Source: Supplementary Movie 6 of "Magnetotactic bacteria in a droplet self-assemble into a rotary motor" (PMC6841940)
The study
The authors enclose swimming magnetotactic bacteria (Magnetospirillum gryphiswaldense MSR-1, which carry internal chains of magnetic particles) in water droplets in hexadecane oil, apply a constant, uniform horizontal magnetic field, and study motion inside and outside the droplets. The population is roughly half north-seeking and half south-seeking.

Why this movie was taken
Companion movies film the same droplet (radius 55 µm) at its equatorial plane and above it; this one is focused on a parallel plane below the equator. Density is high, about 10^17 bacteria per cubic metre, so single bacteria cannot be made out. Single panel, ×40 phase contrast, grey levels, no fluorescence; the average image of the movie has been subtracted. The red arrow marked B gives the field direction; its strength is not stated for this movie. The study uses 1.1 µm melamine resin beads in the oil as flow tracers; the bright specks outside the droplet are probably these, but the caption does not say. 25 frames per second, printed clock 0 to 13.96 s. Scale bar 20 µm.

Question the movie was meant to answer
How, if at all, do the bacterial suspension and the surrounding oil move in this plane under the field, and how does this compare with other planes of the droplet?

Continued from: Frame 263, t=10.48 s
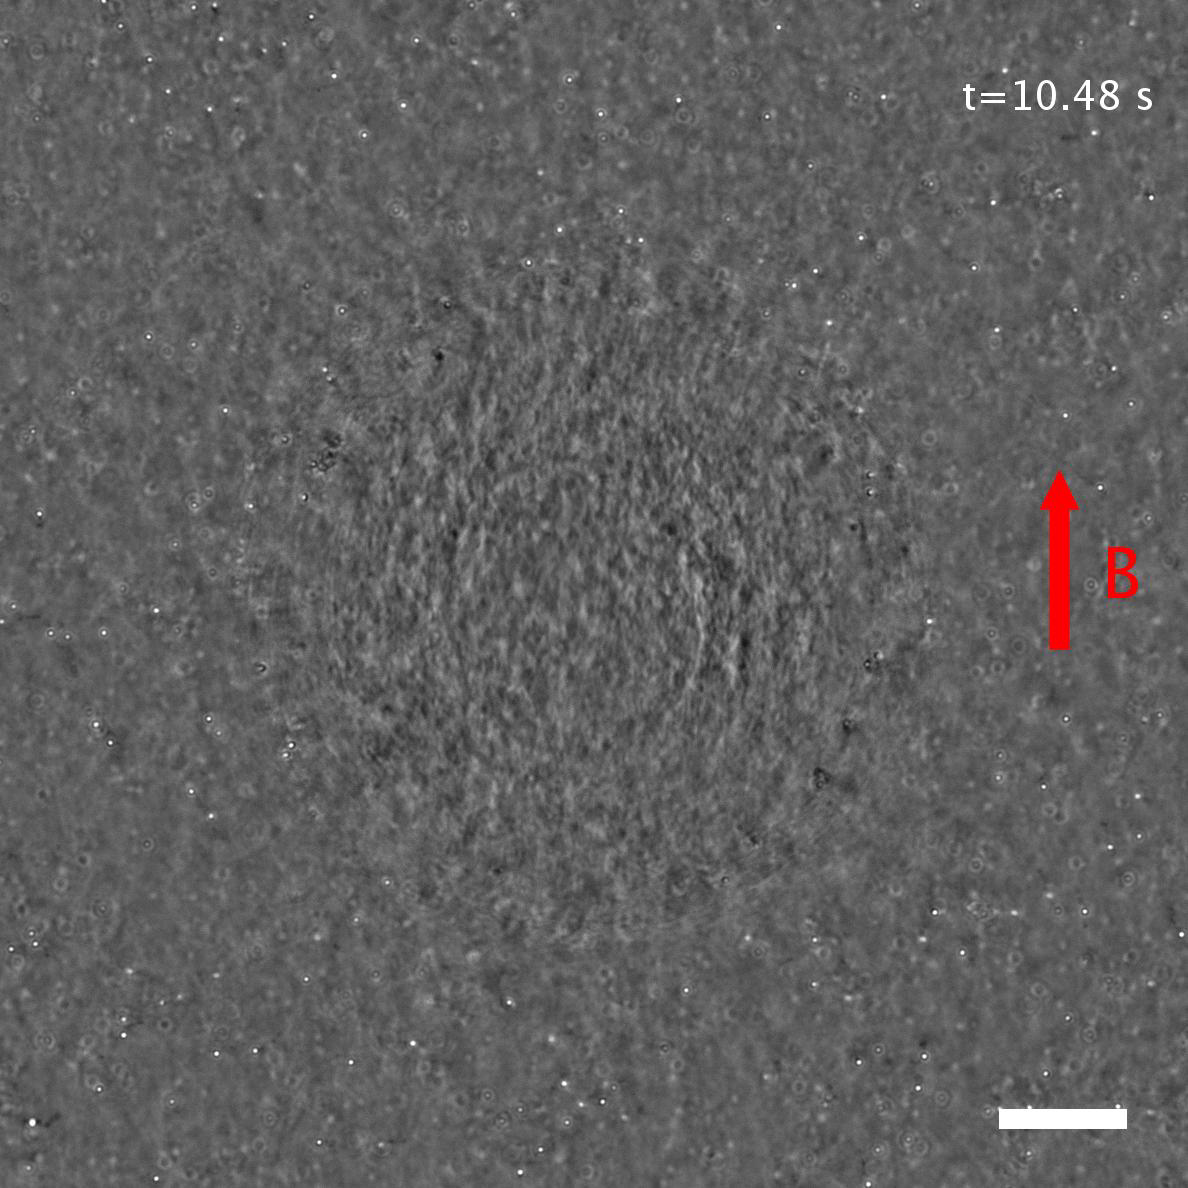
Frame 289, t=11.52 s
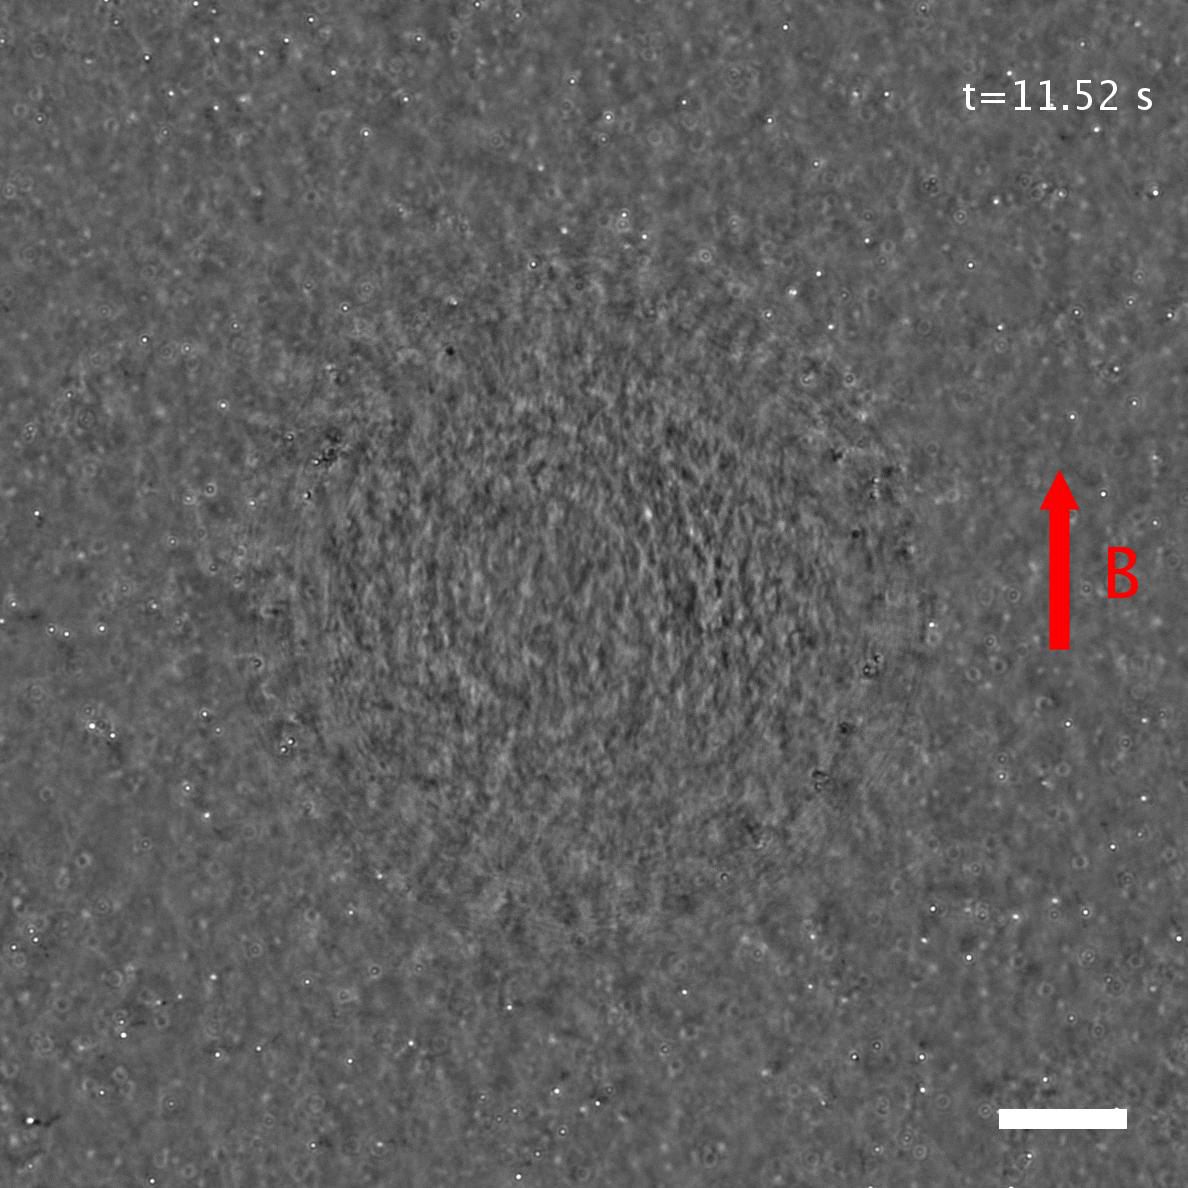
The bacteria keep turning the droplet and its surroundings clockwise, and a marker near the wall shows the same sense. A small dark speck inside the droplet's outline, toward the pole B points toward on the flank away from the arrow, glides clockwise about 2 µm with steady progress, unlike the flickering grain. Particles by the two edges shift only about 0.5-1.3 µm, and probable beads beyond the poles about 0.2-1.4 µm, mostly in the same sense, while the interior grain drifts clockwise at very roughly 3 µm/s. The speck's speed, between those of the oil and the core, fits a place on or near the interface. Whether it lies in the water, on the interface or in oil beneath the droplet is unclear.

On the arrow-side flank the grain leans slightly counterclockwise of B for much of the first half second, the sense expected if magnetic torque drives the flow, but then swings back and forth. Averaged over the interval the lean is well under a degree, so it does not establish a net tilt.

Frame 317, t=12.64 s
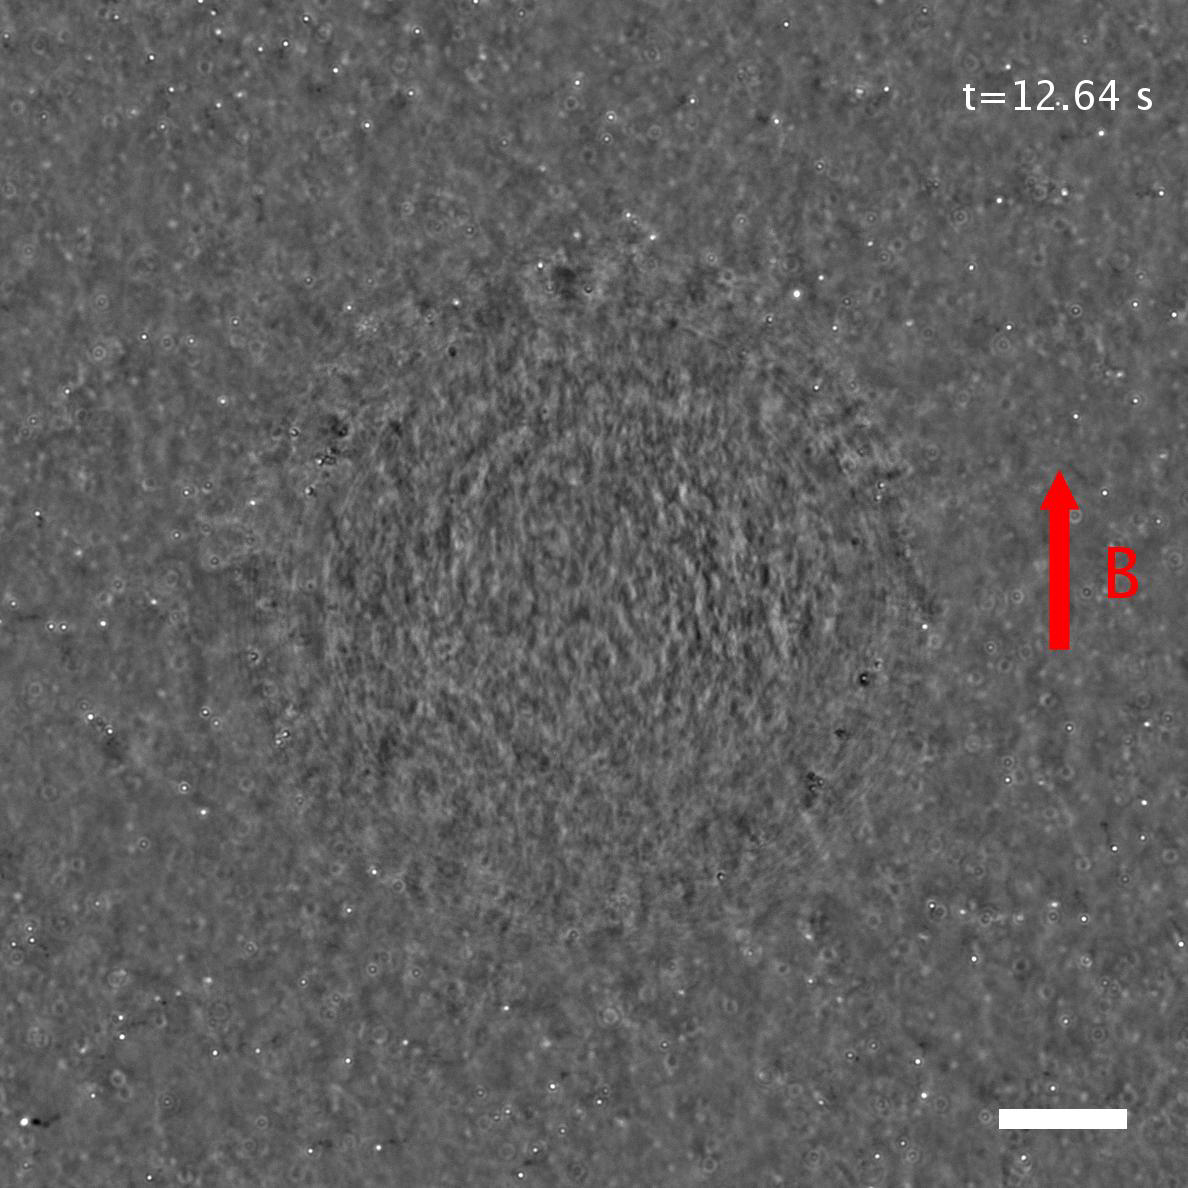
The bacteria keep the suspension and the oil circulating clockwise, but the motion near the wall looks less uniform than the last note suggested. The dark speck near the interface now barely advances, about 0.4 µm in 1.12 s, so it is weak evidence that the interface turns steadily. Passing cells may have pushed it earlier, or it may sit at a height where the flow differs.

Particles by the arrow-side edge still move about 1-2 µm against B and those by the opposite edge about 1-1.4 µm mostly along it. Probable beads beyond the poles shift about 0.6-1.3 µm in opposite sideways directions. The interior grain drifts clockwise as fast as at the start. The forcing therefore has not failed.

At the pole B points toward, a dark patch emerges late in the interval. It could be crowded cells, expected where swimmers are stopped, but similar patches have come and gone at the opposite pole.

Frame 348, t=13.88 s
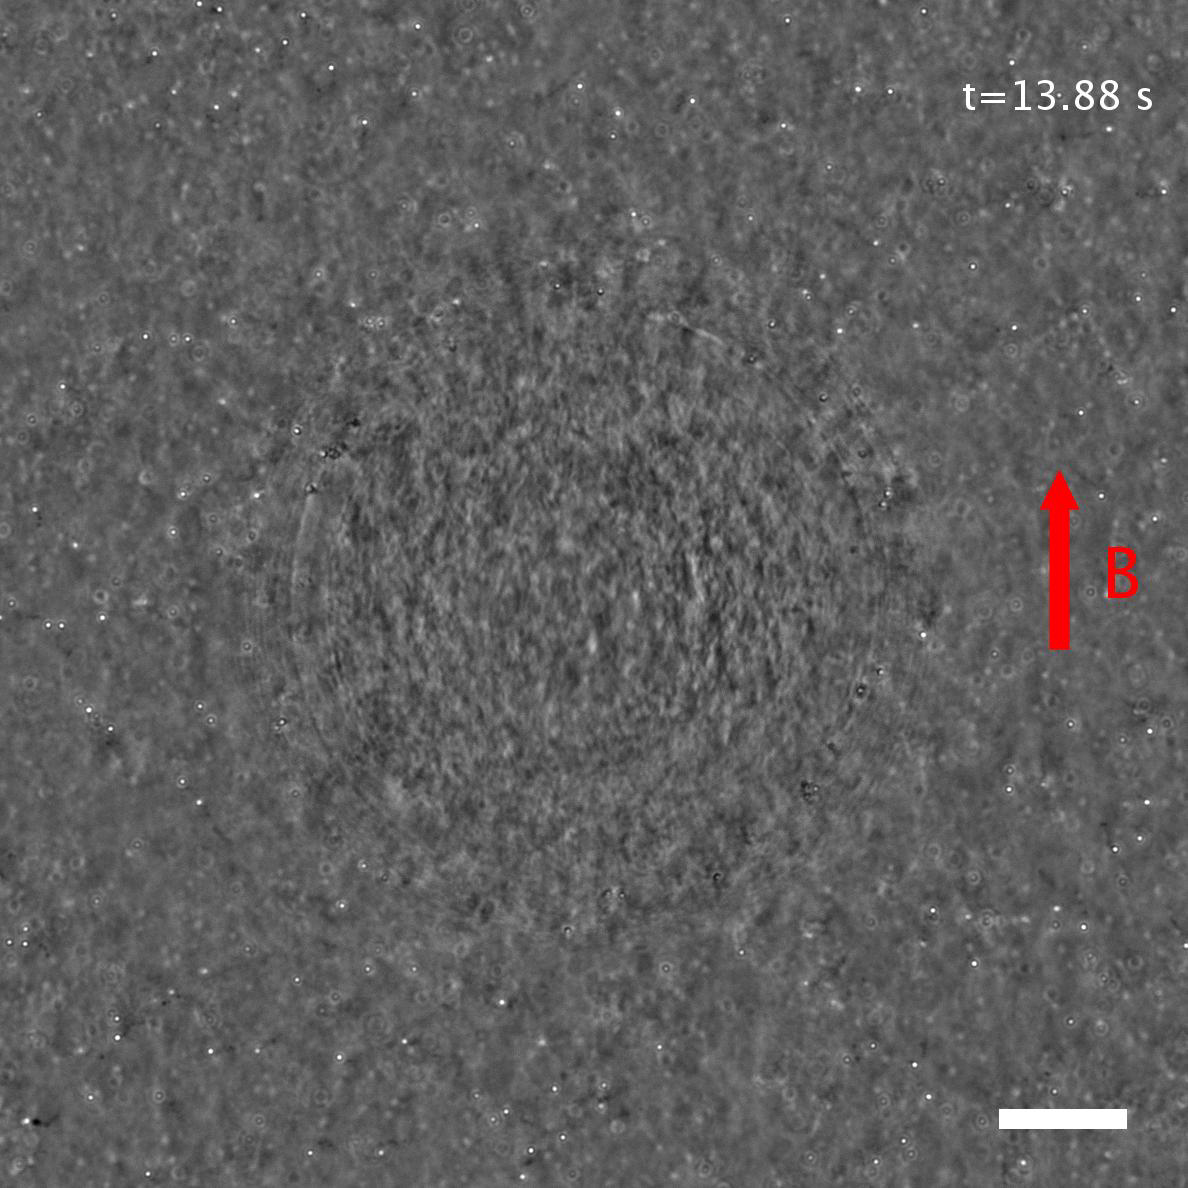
The bacteria end the movie still turning their droplet and pulling on the oil, so the vortex looks like a sustained state rather than a start-up swirl. Over 1.24 s, particles by the arrow-side edge move about 1.1-1.8 µm against B and several by the opposite edge about 1-1.9 µm mostly along it, while probable beads beyond the two poles mostly shift about 1-1.3 µm in opposite sideways directions. Beads nearest the droplet have travelled roughly 5-15 µm since the start, at most about a twentieth of a turn, though individual cells had time for several crossings. The core, drifting clockwise at a few micrometres per second on a smaller circle, has gone through a larger angle.

The dark patch at the pole B points toward fades, which weakens crowding there as its cause. The grain is again redrawn between views, strongest on the arrow-side flank, with only a slight average lean counterclockwise of B, about a degree.

This plane thus establishes clockwise rotation of both the suspension and the oil. Clockwise flow in the other planes would favour whole-droplet rotation under a net magnetic torque; a reversal above would favour counter-rotating halves.

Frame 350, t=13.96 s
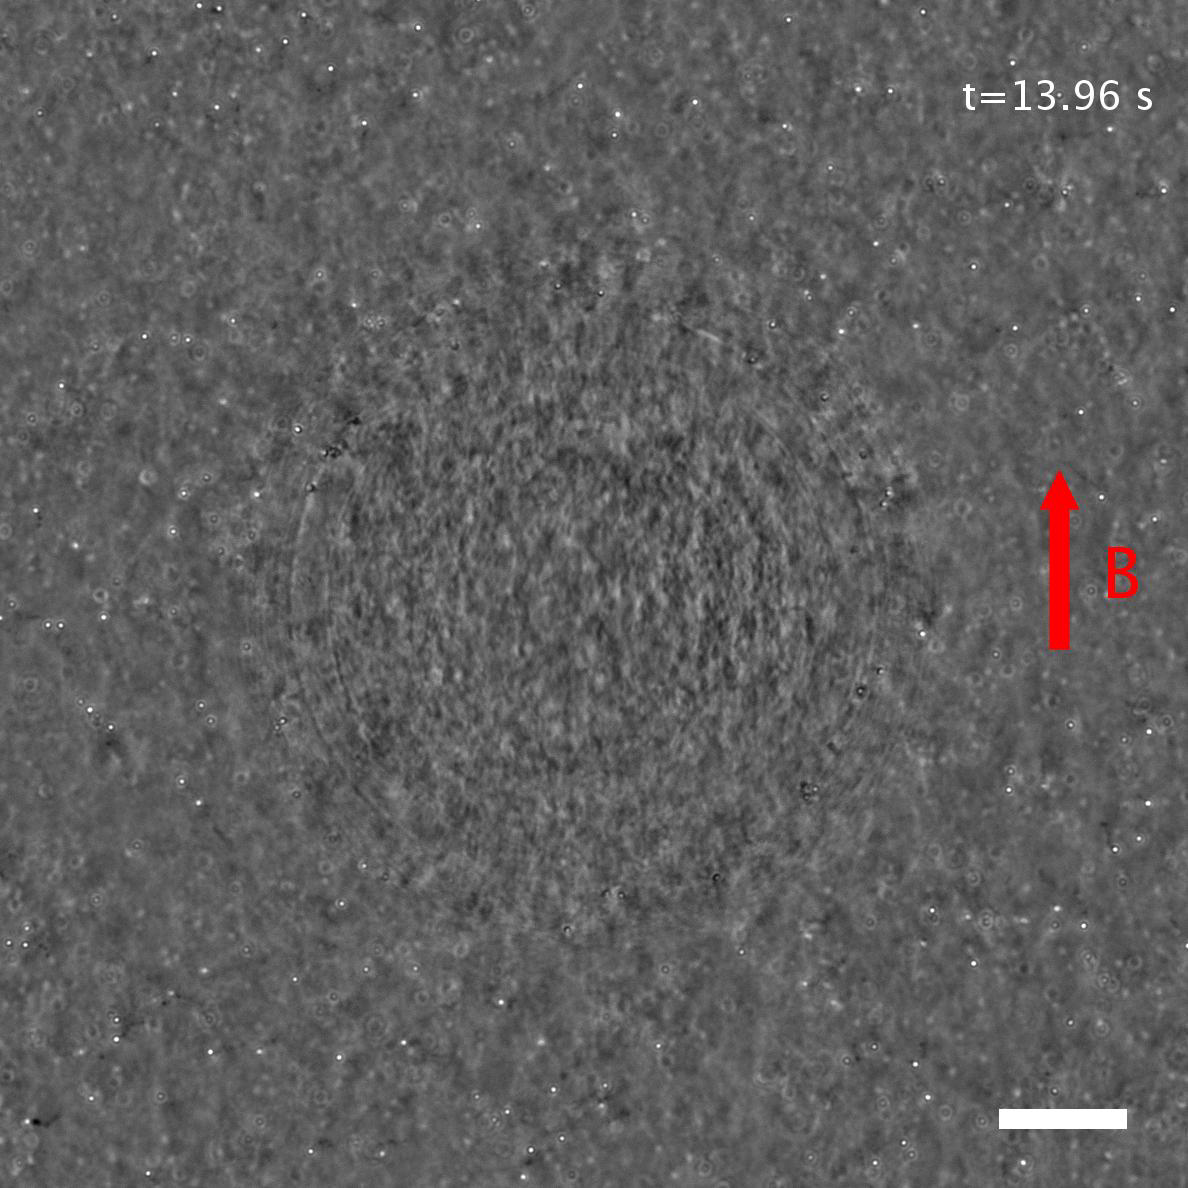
The bacteria show no visible change of state in these last 0.08 s; the interval is too short to test the oil flow again. At about 1 µm/s, oil near the droplet would move less than 0.1 µm, and the edge particles and probable beads are almost unmoved, within what Brownian jiggling would allow.

The suspension works on a much faster clock. Its grain stays mostly along B, yet many streaks already differ after 0.04 s, including a bright one on the arrow-side flank that is lost. A typical swimmer would cover only 1-2 µm in that time, so swimming may not be the sole cause. Rolling of the helical cell bodies, which turn against their flagella, and overlap of out-of-focus cells probably add to the flicker.

Rapid redrawing alone therefore says little about net transport; the clockwise rotation rests on the grain's average drift over longer times. The core outran the oil in that drift, so the droplet need not turn rigidly with its surface.

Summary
*Magnetospirillum* cells confined in the droplet turn their suspension and the surrounding oil into one clockwise vortex, present from the first second to the last. North- and south-seekers swim oppositely along B, probably until the curved interface deflects them. The field resists that turning, and both groups can pass the same sense of torque to the water, because their magnetic moments align the same way. The mobile interface would then shear the oil. This mechanism is inferred, since single cells and their tilts are unresolved.

Single streaks in the grain are largely lost within about 0.16 s, but their average drift is clockwise nearly everywhere, roughly 2-4 µm/s over the core and fastest toward the poles. The direction is firm; the speed is approximate and probably low on the flanks. The core's speed barely changes. Oil near the edge moves at about 1 µm/s at first, then about 0.6-0.75 µm/s, falling off roughly as the square of distance, as expected around a rotating sphere. It is dragged two to five times faster on the arrow side than opposite until about 8 s, and more evenly later. Viscosity would stop unforced flow within milliseconds, so the cells must work continuously.

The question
Answered for this plane: below the equator, the suspension and the oil both rotate clockwise, the core faster than the edge, so not as a rigid body.

This movie alone cannot compare planes, but companion movies can. In the same droplet the core also turns clockwise at the equator and above it, and so does the oil. At the equator there is no coherent rotation before the field is switched on; the swirl then builds within seconds and is faster than in the planes above and below. All three planes thus turn one way. This favours whole-droplet rotation under a net magnetic torque over counter-rotating halves.

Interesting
1. Probable beads also drift outward, typically 2-4 µm over the movie. This happens on all sides, is absent beside the droplet, and grows with distance. It is absent in the companion movie above the equator. Pumping by the cells should be strongest near the droplet, so convection, a settling droplet or a slow focus change is likelier. Confidence: good on the drift, low on cause. Film beads with the field off, with killed cells and without a droplet.

2. The vortex never changes handedness here. In a companion movie the rotation faded with the field off and reversed after B was reversed. By symmetry, handed flagella in a horizontal field should give the same sense for both field directions, so the prior arrangement of cells or a small extra asymmetry probably chooses. That would also fit another companion movie, whose caption reports one droplet turning oppositely to the rest. Restart many droplets from rest under each field direction.

3. The grain's average lean is about half a degree counterclockwise of B. That is the sense expected if magnetic torque drives the rotation, and close to the degree or less that a torque balance needs with the species' measured moment (PMC5472611) in a field of 1-4 mT. The arrow may not mark B to better than a degree, so confidence is low. Compare the lean before and after reversing B.

